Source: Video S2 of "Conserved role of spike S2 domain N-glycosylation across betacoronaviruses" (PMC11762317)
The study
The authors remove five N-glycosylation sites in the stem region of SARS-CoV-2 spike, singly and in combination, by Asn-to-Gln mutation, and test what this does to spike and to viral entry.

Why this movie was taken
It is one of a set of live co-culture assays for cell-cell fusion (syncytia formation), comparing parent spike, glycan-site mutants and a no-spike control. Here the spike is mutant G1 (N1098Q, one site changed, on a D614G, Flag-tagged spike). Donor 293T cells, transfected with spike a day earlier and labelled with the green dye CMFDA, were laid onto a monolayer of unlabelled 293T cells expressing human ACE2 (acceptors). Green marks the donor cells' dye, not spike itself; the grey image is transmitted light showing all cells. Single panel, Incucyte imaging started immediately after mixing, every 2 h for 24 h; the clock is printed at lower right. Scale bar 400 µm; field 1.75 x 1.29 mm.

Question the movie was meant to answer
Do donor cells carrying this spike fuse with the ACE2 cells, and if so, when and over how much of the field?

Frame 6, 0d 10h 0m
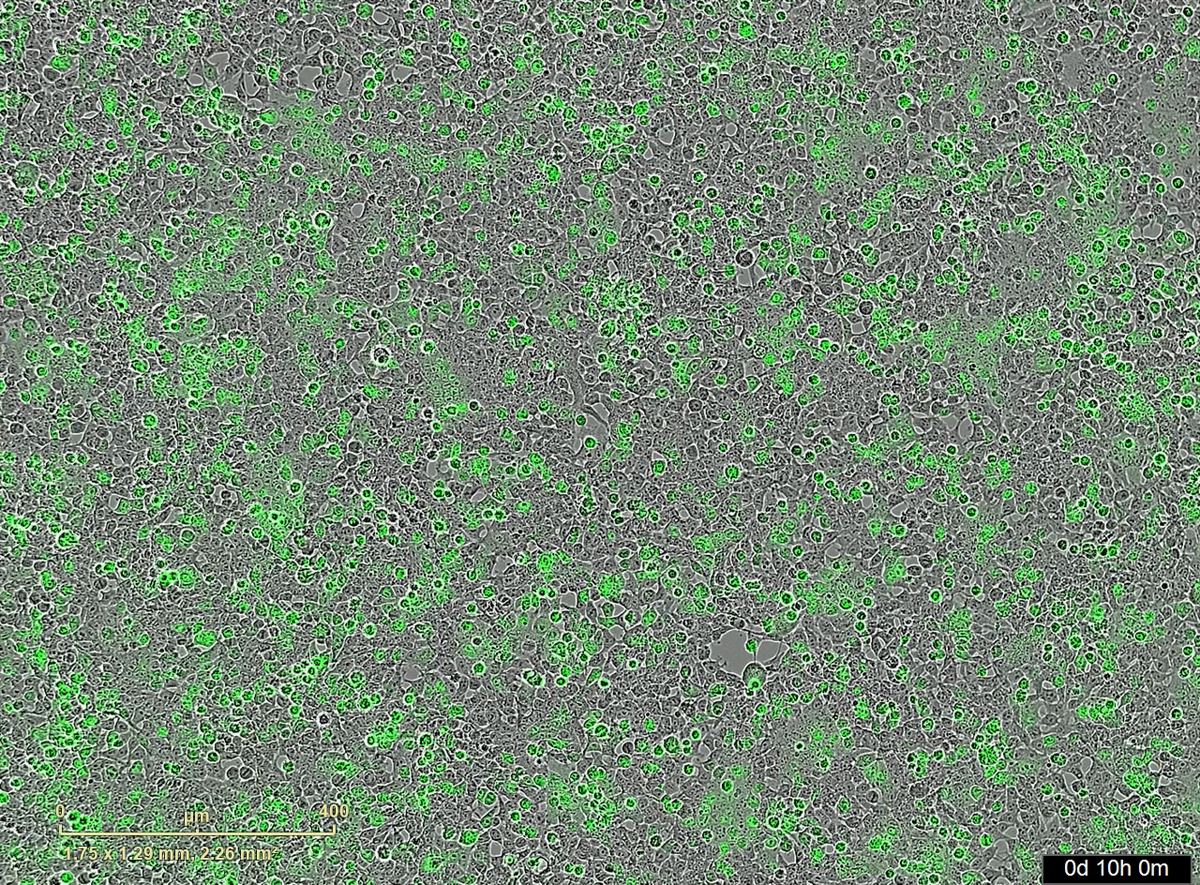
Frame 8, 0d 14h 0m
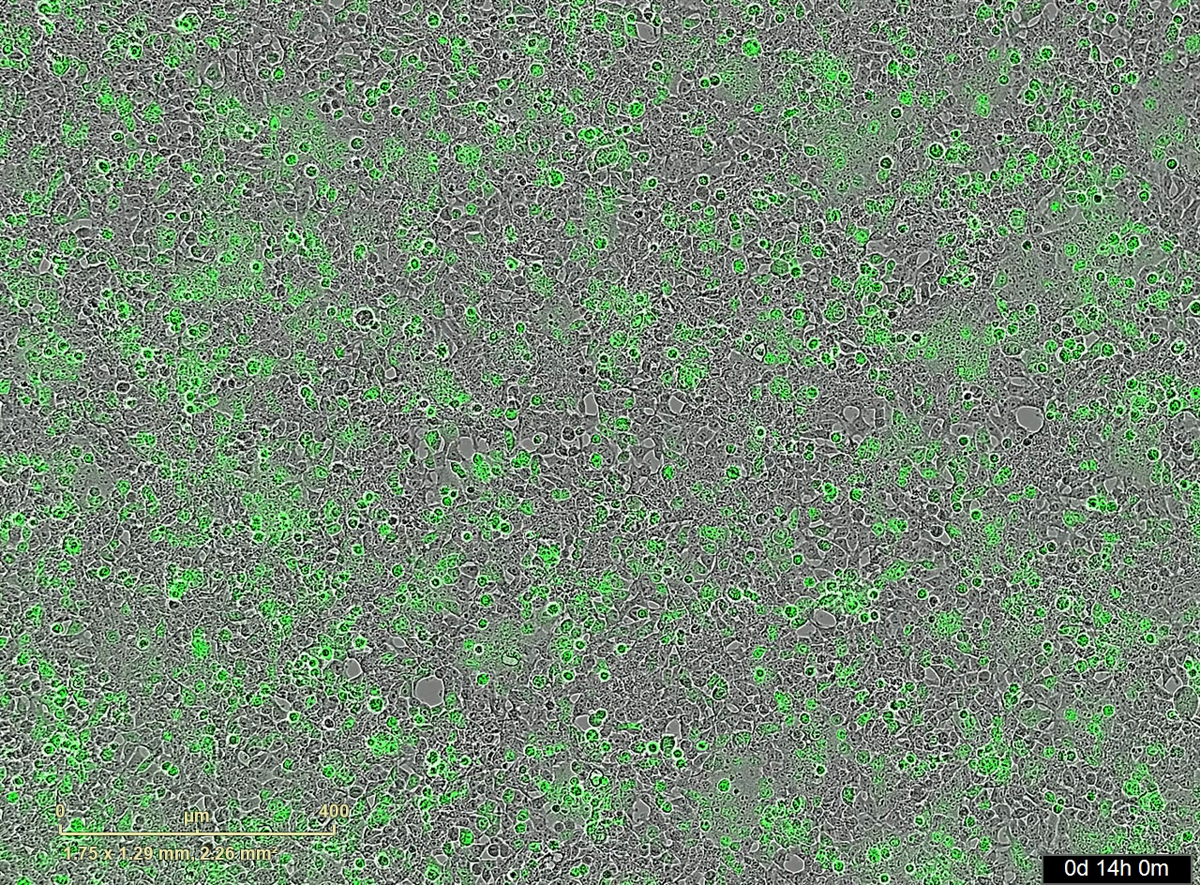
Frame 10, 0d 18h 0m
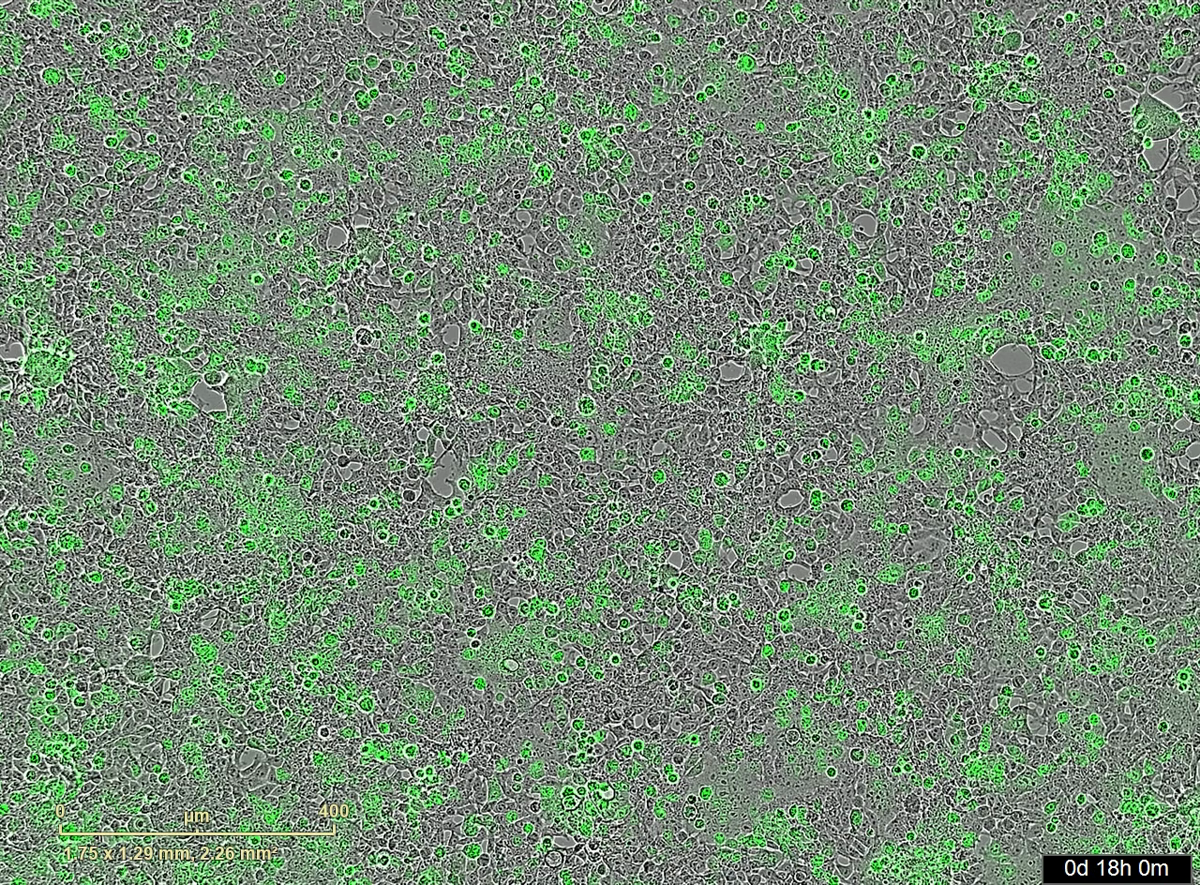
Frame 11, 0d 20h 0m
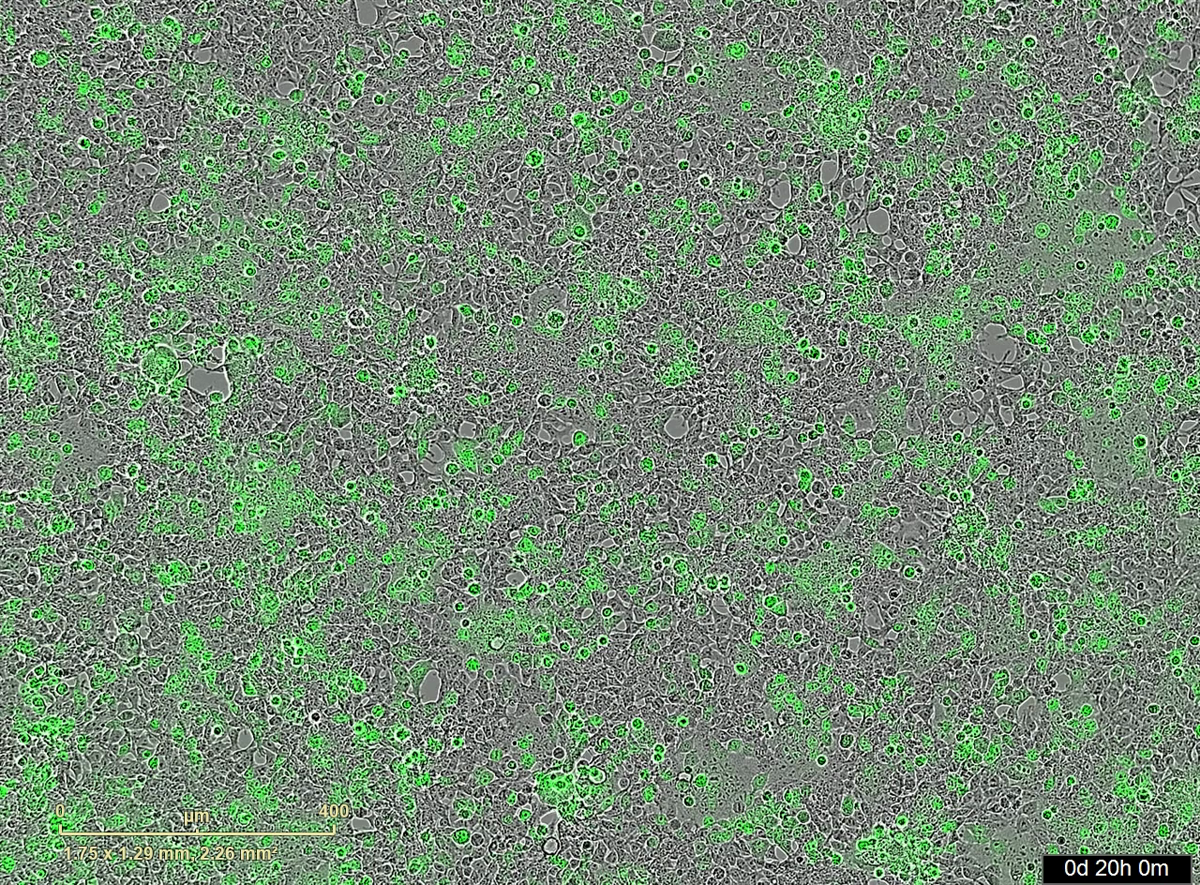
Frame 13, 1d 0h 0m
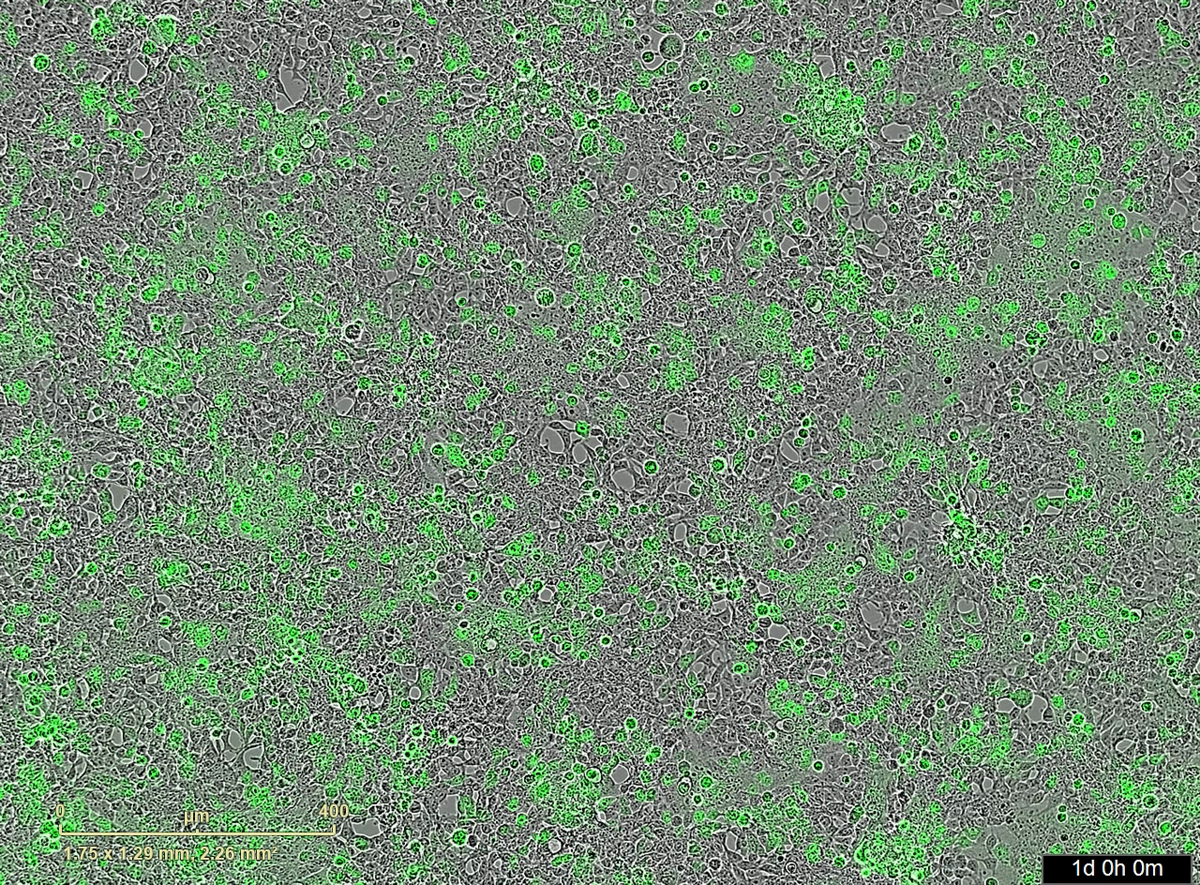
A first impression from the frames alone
Probable syncytia contract into raised masses and then respread within a few hours. The frames show a flat dyed patch at 10 h raised by 12 h and flat by 16 h, another compact at 18 h and broad again by 22 h, and a third rounded at 20-22 h and flat at 24 h. Spike syncytia are often described as heading toward detachment or death, so reversal is worth attention. Inference: actomyosin tension and adhesion trade dominance in a large shared cytoplasm, perhaps with fusion events or synchronised mitosis of shared nuclei as the trigger. The shape changes are fairly certain, but the cause is unknown.

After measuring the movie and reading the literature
Fused cells ball up, then spread out again
In one movie of cells fused by the unmodified viral spike, at least one giant cell shrank into a thick ball and flattened again within six hours and two more balls flattened, while in the mutant movie the same change is suggested for one of three bodies.

The cause of this behaviour is untested: there is no DNA, actin or death marker and frames are 2 h apart. In the G1 movie itself, the test that would tie a ball to the patch that follows it, constant total dye, failed in both bodies outlined.

What is seen in G1: of the reader's three bodies, one (left) is a smooth ball at 20 and 22 h and a flat patch at 24 h, but its total dye doubles and its brightness does not fall, so neighbours or new fusions are probably included. One (upper right) shrinks from about 10,900 to 3,200 um2 between 16 and 18 h and opens gaps, but breaks into clumps at 20 h, and the same body returning is not shown. One (lower middle) carries rounded cells and shows no dye change. So the reader's 'fairly certain' shape changes hold for one of three, with reservations.

The parent movie gives the stronger case. Body F measures 17,600, 8,100, 13,500 and 23,800 um2 at 16, 18, 20 and 24 h, while total dye stays within 12% and mean dye moves inversely with area. Bodies B and D were outlined only from their compact state; both flatten, with dye changing by +26% and -8%, and B ends with a thin ruffled front on bare substrate. Of six boxed parent masses, four thin clearly by 24 h; C and E hardly do, and another dense body near F stays compact. These were chosen, not a census. Bare area over the parent field goes from 1.8% at 16 h to 9.3% at 20 h and 6.6% at 24 h. The triple-plus, five-site and no-spike wells show neither large syncytia nor this behaviour by eye.

Tension with loss of edge adhesion is my first guess because of taut concave edges and threads. Mitotic rounding of a shared cytoplasm is close behind. A disturbance of the plate is also live: all wells shift together at both 18 and 20 h, so I withdraw the argument that contraction came first.

The paper says membranes rupture when over-stretched and its Fig. 2 measures only 16 h. The nearest paper opened reports growth then lytic rupture. What remains new is narrow: three outlined parent bodies flatten again after collapse, one with a full measured cycle. Rounding and respreading is ordinary cell behaviour, so I call it a new case of a known kind. Imaging every 2-5 min with H2B, LifeAct and a death dye, with and without a ROCK inhibitor and with an undisturbed plate, would decide.

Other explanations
Synchronous mitosis of shared nuclei with mitotic rounding, about 30%: for it, one rounding-flattening cycle and discrete nuclei fading by eye in the round state; against it, B and G1 left look round at two frames 2 h apart, long for a normal mitosis (knowledge), and a paper calls spike syncytia senescent. Not testable at 1.46 um per pixel without a DNA label.
Common handling or temperature disturbance as trigger, about 25%: all five wells shift together not only at 20 h (13-17 px in y) but also at 18 h (6-10 px in x). I had argued that F and G1 upper right contract before the disturbance; the 18 h shift removes that argument. Left against it: unfused neighbours and the no-spike well show no visible retraction. It would explain timing, not the recovery.
Unfused cells piling up and dispersing: under 5% for parent F; about 10% for B and D; about 30% for G1 left, about 60% for G1 lower middle.
Rupture and death, the paper's wording: not F, B or D up to 24 h; possible for bodies not followed. C and the dense body near F had not respread by 24 h.
Focus, drift or display artefact: under 5%; neighbours in the same frames are unchanged, though overlay scaling limits the dye figures.

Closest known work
Nearest: PMC8384103 (opened, passages): spike-ACE2 syncytia grow steadily, then rupture with LDH release and caspase/GSDME death; same kind of assay, no recovery in the passages read. Left as new: flattening after collapse in 3 outlined parent bodies.
PMC8104966 (opened, passages): fusion, nuclear clumping, vacuoles, disintegration by 48-72 h; no reversible rounding in the passages read.
PMC2669054 (opened, passages): tumour cells withdraw protrusions, become spherical and almost float in M phase; same kind of rounding, not viral fusion.
PMC11326701 (opened, passages): spike syncytia described as senescent; no shape reversal found.
PMC8220125 (opened, passages): spike fusion and nuclear mixing in 293T; no rounding cycle found.
PMC13465643 (not opened, abstract opening): RhoA-Rock1 in paramyxovirus syncytium formation.

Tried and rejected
Fixed-box dye and bare area in G1: no dye rise in the lower-middle body and none in the left ball; boxes mix neighbours. Whole-field bare area: finds the parent collapse, blind to G1 events. Dense-green-mass detector: rises to 16 in G1 and 19 in the parent but also to 5 in no spike, so it counts clusters as well. Bright-rim fraction: no whole-field signal in G1. Dye conservation: passes in parent F and D, looser in B (+26%), fails in G1 left and upper right. 'Contraction came before the disturbance': withdrawn, since wells also shift at 18 h. Nuclear state: unresolved. Nine searches found no report of reversible contraction in titles, abstracts or openings; the search reaches only those.

